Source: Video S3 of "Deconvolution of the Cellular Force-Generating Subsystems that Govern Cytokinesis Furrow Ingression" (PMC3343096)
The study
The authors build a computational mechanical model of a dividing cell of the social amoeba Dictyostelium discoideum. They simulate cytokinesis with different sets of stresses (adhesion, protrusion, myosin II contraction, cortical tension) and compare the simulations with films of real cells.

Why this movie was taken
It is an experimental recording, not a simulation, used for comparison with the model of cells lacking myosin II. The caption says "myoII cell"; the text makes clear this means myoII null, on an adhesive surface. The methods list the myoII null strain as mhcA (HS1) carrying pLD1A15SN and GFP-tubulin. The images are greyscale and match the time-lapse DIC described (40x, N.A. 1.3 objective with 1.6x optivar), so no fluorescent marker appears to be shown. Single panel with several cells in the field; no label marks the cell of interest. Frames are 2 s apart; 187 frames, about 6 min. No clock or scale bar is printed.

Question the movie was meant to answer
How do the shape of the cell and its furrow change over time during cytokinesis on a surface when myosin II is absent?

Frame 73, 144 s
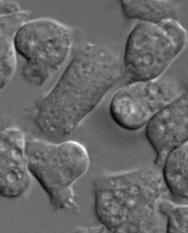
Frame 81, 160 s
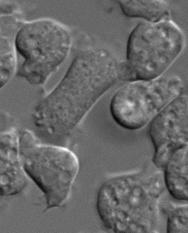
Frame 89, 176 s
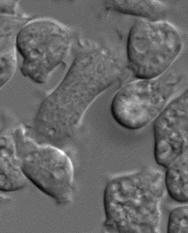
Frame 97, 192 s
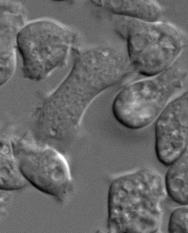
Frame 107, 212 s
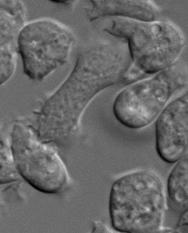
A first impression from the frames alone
A cell apparently riding on the round cell drops into the furrow of a myosin II-null divider. Seen: a diffuse dark shadow lies beside the round cell's smooth end by about 138-144 s. A thin lip appears there at about 232-250 s, outside that cell's sharp outline. By 294 s the lip has filled into a ruffled body, and by 338 s it is a complete cell lying between the daughters. The bright relief inside the round cell fades as the body fills, yet the round cell does not shrink. Known: Dictyostelium neighbours can cross furrows and aid separation. Inference: here the helper seems to arrive from on top of another cell instead of crawling across the substrate. It touches the neck only at about 290-294 s, after fast thinning began, so it more likely affects the final separation than the ingression. An extruded fragment of the round cell, or release of an engulfed cell, is less likely but not excluded.

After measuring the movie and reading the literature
Cell apparently climbs off neighbour into dividing furrow
In one film of a dividing amoeba lacking myosin II, a second amoeba that was apparently perched out of focus on a neighbouring cell comes down into the furrow and ends up lying between the two daughters; whether it helps them separate cannot be told.

The test that would settle this, a z-stack with a nuclear or membrane label, does not exist for this film, and there is one event in one myosin II-null division.

What is seen: the divider lies beside a round cell with a smooth end. From about 130 s a broad, out-of-focus shadow lies outside that end, -17 to -26 grey levels against -2 to -5 at clean edges of three other cells, and it is gone when the event is over. A lip appears at about 230-250 s, becomes a vacuolated ruffled body by 278-298 s, and ends as a separate cell between the daughters.

What is inferred: that this was a second cell riding on the first. A defocused bright blob moves from over the round cell into the body, and the round cell loses only about 15% of its area while a body about 77% as large appears. One result goes against using the shadow as proof. In the wild-type film, raised parts of single cells also cast dark patches on bare ground, smaller and briefer but equally dark. A tall lobe of the round cell that pinched off is therefore still possible. I give about 0.78 to the rider and 0.16 to the lobe.

What is untested: recruitment and help. Thinning speeds up from about 244 s, before contact at about 280-290 s. My first tracker suggested a sudden collapse at contact; parallel-line kymographs show this was a tracking jump and that thinning runs smoothly through contact. The edge facing the intruder, nearly still before, does begin to move inward as it arrives. That is a coincidence in time, and the source paper explains a fast last phase in this mutant by curvature alone.

The film is used in Fig. 3C, where the lip and body can be seen unmarked; the Results do not mention them. None was seen in the one other real film. The nearest paper opened, PMC6562445, describes cytokinesis D: neighbours cross the furrow in about 2-4% of divisions and shorten cytokinesis, and in 40 of 40 cells examined they passed between furrow and substrate. What remains new is the apparent start on top of a third cell, next to a divider without myosin II. This is an unusual route for a known kind of visitor, with help unproven. For the source paper it is a modest caution: its example of single-cell furrow mechanics had a neighbour at its neck in the last phase, although its plotted averages come from other data.

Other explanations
Raised lobe of the round cell that reached the substrate and pinched off (cytofission): about 0.16. For: it would give the same shadow and moving relief, single cells do cast such shadows, the round cell loses some area, and myosin II-null cells are often multinucleate (established knowledge). Against: full-sized vacuolated body, footprint mostly kept, sharp boundary from the first lip frames. Not excluded.
Release of an engulfed cell: about 0.02. No enclosing vacuole or opening seen.
Cell that floated in: about 0.02. The relief was over the round cell long before.
Substrate crawler from behind or beneath: about 0.02. The gap was empty in focus until the lip appeared.
Optical or file artefact: under 0.01.

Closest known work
Nearest paper opened: PMC6562445 (results and figures read). Dictyostelium cytokinesis D: neighbours cross the furrow in about 2-4% of divisions; cytokinesis takes 143 s with a midwife versus 183 s without; in 40 of 40 cells the midwife passed between furrow and substrate. Same: a neighbour ends between the daughters. Left as new: apparent arrival from on top of a third cell, and a divider lacking myosin II; that study used AX2.
PMC5735089 (passages opened): reviews cytokinesis D; myosin II-null cells grow poorly in aggregates and become multinucleate. No descending midwife.
PMC2659751 (not opened, listed): Entamoeba bridges severed with help from neighbours.
PMC7349700 (not opened, listed): unilateral furrows, including a myosin II-null background.
Nagasaki & Uyeda 2008 is known only through PMC6562445; it may include myosin II-null cases.

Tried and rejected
Fixed gap-box shadow: confounded by cells crossing the box; replaced by outline-relative profiles. Bright-pixel counts in the round cell: ambiguous; replaced by blob tracking. Sudden neck collapse at contact: a tracker jump, withdrawn after parallel-line kymographs. Shadow as proof of a separate cell: rejected, since single wild-type cells cast smaller ones. Lip timing (230-250 s) matching the start of fast thinning (244 s) as evidence of help: rejected, since there was no contact yet and the far edge did the moving. Searches on cell riding and on engulfment and release: no closer match.

